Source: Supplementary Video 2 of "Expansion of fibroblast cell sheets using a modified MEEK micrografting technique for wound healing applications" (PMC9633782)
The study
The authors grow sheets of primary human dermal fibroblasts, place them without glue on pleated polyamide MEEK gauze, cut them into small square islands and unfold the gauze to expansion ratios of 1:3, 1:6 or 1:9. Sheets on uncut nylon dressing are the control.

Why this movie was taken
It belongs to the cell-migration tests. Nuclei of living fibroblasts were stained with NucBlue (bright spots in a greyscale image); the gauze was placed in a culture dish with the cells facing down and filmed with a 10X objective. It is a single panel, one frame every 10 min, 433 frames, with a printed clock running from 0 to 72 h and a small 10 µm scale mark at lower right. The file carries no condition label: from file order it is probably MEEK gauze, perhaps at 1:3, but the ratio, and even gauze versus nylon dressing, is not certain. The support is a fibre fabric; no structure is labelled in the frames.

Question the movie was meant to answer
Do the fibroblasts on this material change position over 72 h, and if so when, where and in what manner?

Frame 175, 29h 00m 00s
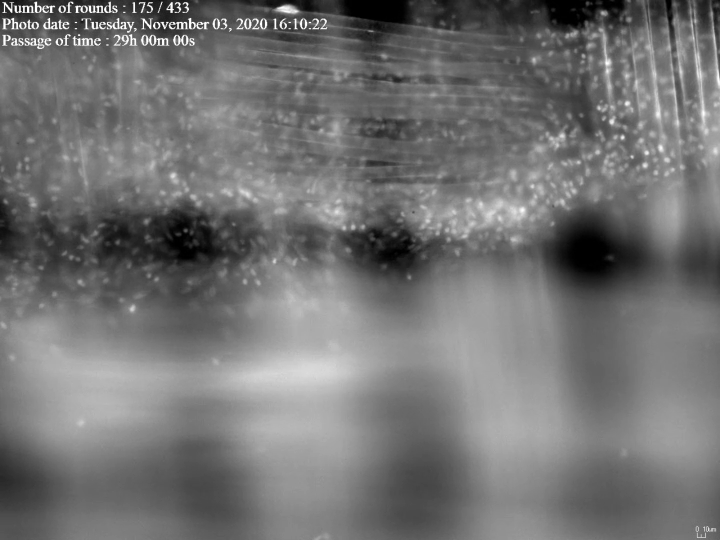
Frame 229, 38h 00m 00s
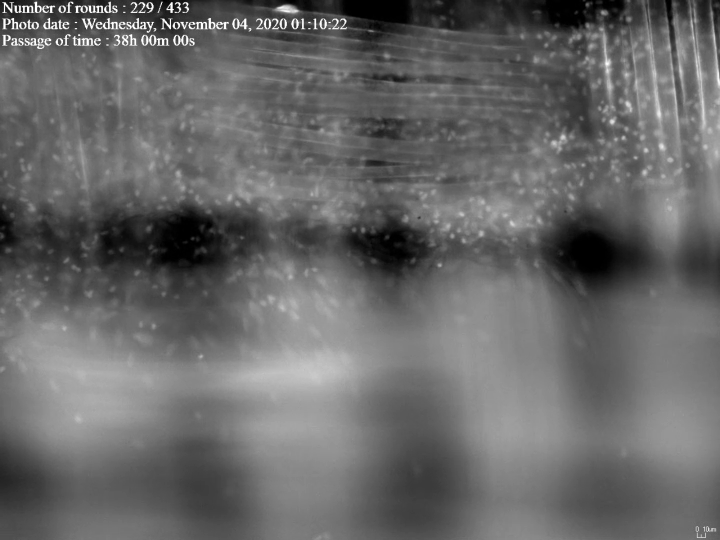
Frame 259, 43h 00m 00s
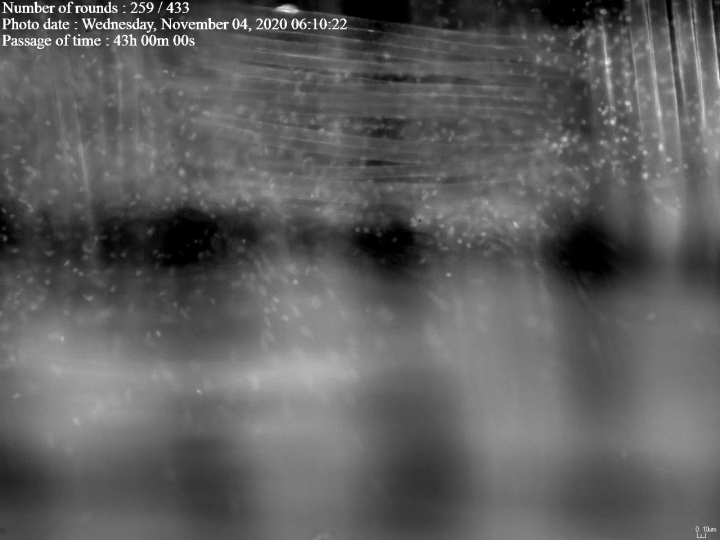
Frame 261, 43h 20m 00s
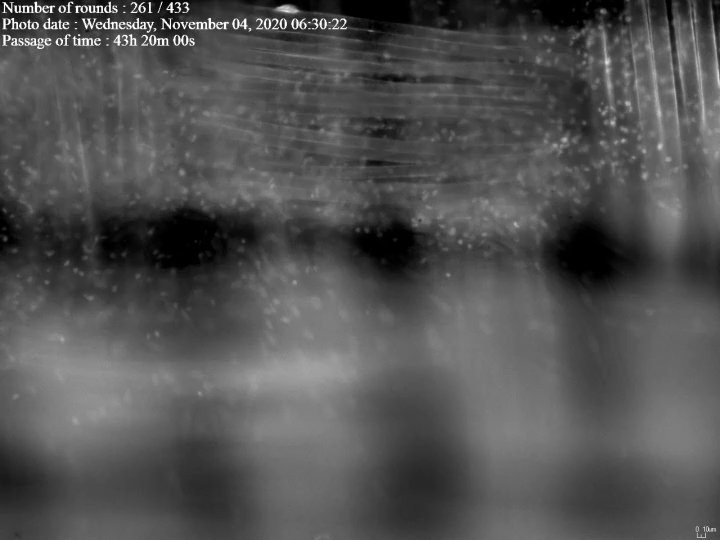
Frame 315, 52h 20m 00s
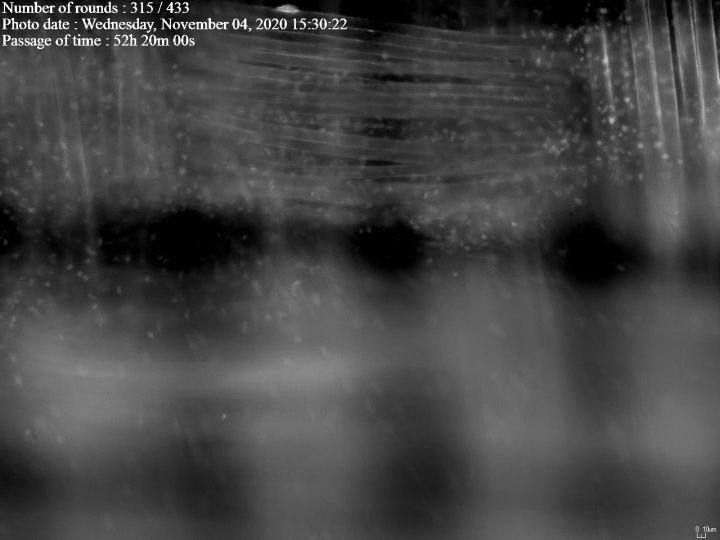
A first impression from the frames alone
Gap nuclei share one oblique slant, always to the same side of the margin's normal, unlike the main fabric fibre directions. Seen: from about 29 h the elongated nuclei in the gap tilt mostly the same way. The slant persists to 72 h over several hundred micrometres, although the main visible fibre bundles run nearly parallel or nearly perpendicular to the margin. The bright cell near the centre and the protruding cluster also slide toward the same end of the margin as the slant points. Established: elongated cells, including fibroblasts, can align nematically, and some elongated cell types adopt a tilt of consistent handedness at boundaries. Inference: besides guidance by matrix strands, the slant could be a chiral or nematic order set by the margin, or a laboratory-frame cue such as dish scratches, tilt or flow. The notes considered guidance by strands, matrix or tracks but not handedness. The flank's early shear goes the other way, so the bias is not universal.

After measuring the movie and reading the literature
Fibroblasts leave sheet along one shared slant
In one filmed edge, skin fibroblasts leaving a cut cell-sheet island mostly crossed the gap as a slanted one-way stream (208 of 246 tracks on the same side of the local edge normal), with nuclei pointing along their paths and not along the visible cloth fibres; what sets the slant is unknown.

The tests that would name the cause, several edges of one island and an image or rotation of the bare dish, cannot be run here, and one causal test I could run failed. What follows is therefore a description of one edge.

The slant is real but not universal. Against the local margin normal, 208 of 246 moving tracks in the gap go to the same side: 86/94 in the centre, 51/56 on the right, but only 71/96 on the left, where the median offset is 11 degrees against 24-26 elsewhere. Single frames, in which each nucleus counts once, give 43/55 and 37/51 at frames 301 and 349. Sheet nuclei measured the same way show little order, debris does not share the slant and drift is about a pixel or less. On the left next to the margin there is almost no order.

Tracking shows what the slant is. Cells move along it, 95-99% outward, with the nuclear axis 6-11 degrees from the path. It is the axis of a one-way stream, not standing order. Elongated nuclei pointing along a path are ordinary.

Visible fibres are an unlikely guide: the main fabric directions lie on either side of the slant, although the right-hand bundles lean slightly the same way. Deviations are shared by near neighbours at one time and lost after ten hours, which suggests live alignment or short-lived trails, not fixed local tracks.

Why the stream leans is unknown. Cells cross the left flank first, and the field-wide density falls down and to the right, so layout could set the side. But local density gradients do not predict local direction; one constant direction does far better (32 against 11 degrees), and sparse nuclei slant equally. A dish or flow cue is thus nearly as likely as layout plus persistence.

Chirality is untested and not supported. In the nylon movie, three holes give offsets of zero or the opposite sense; in 1:9 the offsets change sign; 1:3 has almost no outgrowth. The first two are weak controls. The opposite early shear reported on the flank was not confirmed, 21 right and 24 left.

The paper's Fig 5 identifies this as MEEK 1:6. Figs 6 and 7 give speeds and pooled tracks without direction statistics, and the text calls the movement noncoherent and along the fibre. This field is coherent and oblique. Handed oblique fibroblast order is known in confined cultures (PMC9922260); what remains is a correction to the description of one field.

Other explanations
1. Laboratory-frame cue (unlabelled dish scratches, flow, chemical gradient), about 35%, raised after a check. For: a constant direction fits better than the local gradient; sparse nuclei share the tilt. Against: direction changes with depth, about +45 near the margin to +25 deep on the right; no long-lived local deviations. Needs a cell-free dish image or rotated dish: cannot be run.
2. Intrinsic chirality relative to the margin, about 8%. For: 208/246 on one side of the local normal although that normal varies from -7 to +21. Against: one edge; nylon hole nuclei lie -38, -2 and -17 from the outward normal in three holes with usable order, the other sense or zero (the fourth has S 0.17), and nylon velocities are mixed (-10, -22, -10, +18); 1:9 velocity offsets change sign along the edge. Needs several edges of one island: cannot be run.
3. Visible fabric fibres, about 7%. Against: slant lies between the two families and tracks cross fabric bands. For: right-gap warp itself leans up to 0-30 to the same side.
4. Optical or drift artefact, under 3%. Against: sheet nuclei and debris lack the slant; drift is small. (Remaining few per cent: other causes.)

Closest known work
Nearest opened: PMC9922260 (passages). Human fibroblasts confined on rectangles align obliquely with consistent handedness, measured by nuclei over about 1,500 cultures. Same: one-sided oblique nuclear order. Differs: confined, replicated, genetically tested; here an open edge, one-way movement, one edge, no proof of handedness.
PMC7481772 (opened, passages): fibroblast nuclei at a gap edge orient orthogonal to the gap under vibration. Same: nuclear axis tied to gap migration and an external cue. Differs: angles folded to 0-90, so no left-right sign.
Abstract only: PMC10878985 (keloid fibroblasts align globally), PMC6373915 (nuclear orientation and polarised motility), PMC8478414 (radial boundary alignment).
Left as new: only the description of a coherent oblique stream from a sheet island that crosses the visible fabric directions. Nine searches of openly licensed papers found no such report; older and closed literature was not reachable.

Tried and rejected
Local density gradient as direct cause: failed (corr 0.02). Long-lived local tracks: not found beyond 10 h. Visible fibres, drift and optical elongation: not supported. The reader's early opposite shear on the flank: not confirmed, 45 early left-flank tracks split 21 right and 24 left. First margin detection was noisy and replaced by a density contour. Scripts in checks returned nothing and were rerun smaller. The named bright cell and protruding cluster were not tracked individually. Dish scratches and flow cannot be tested in this movie.

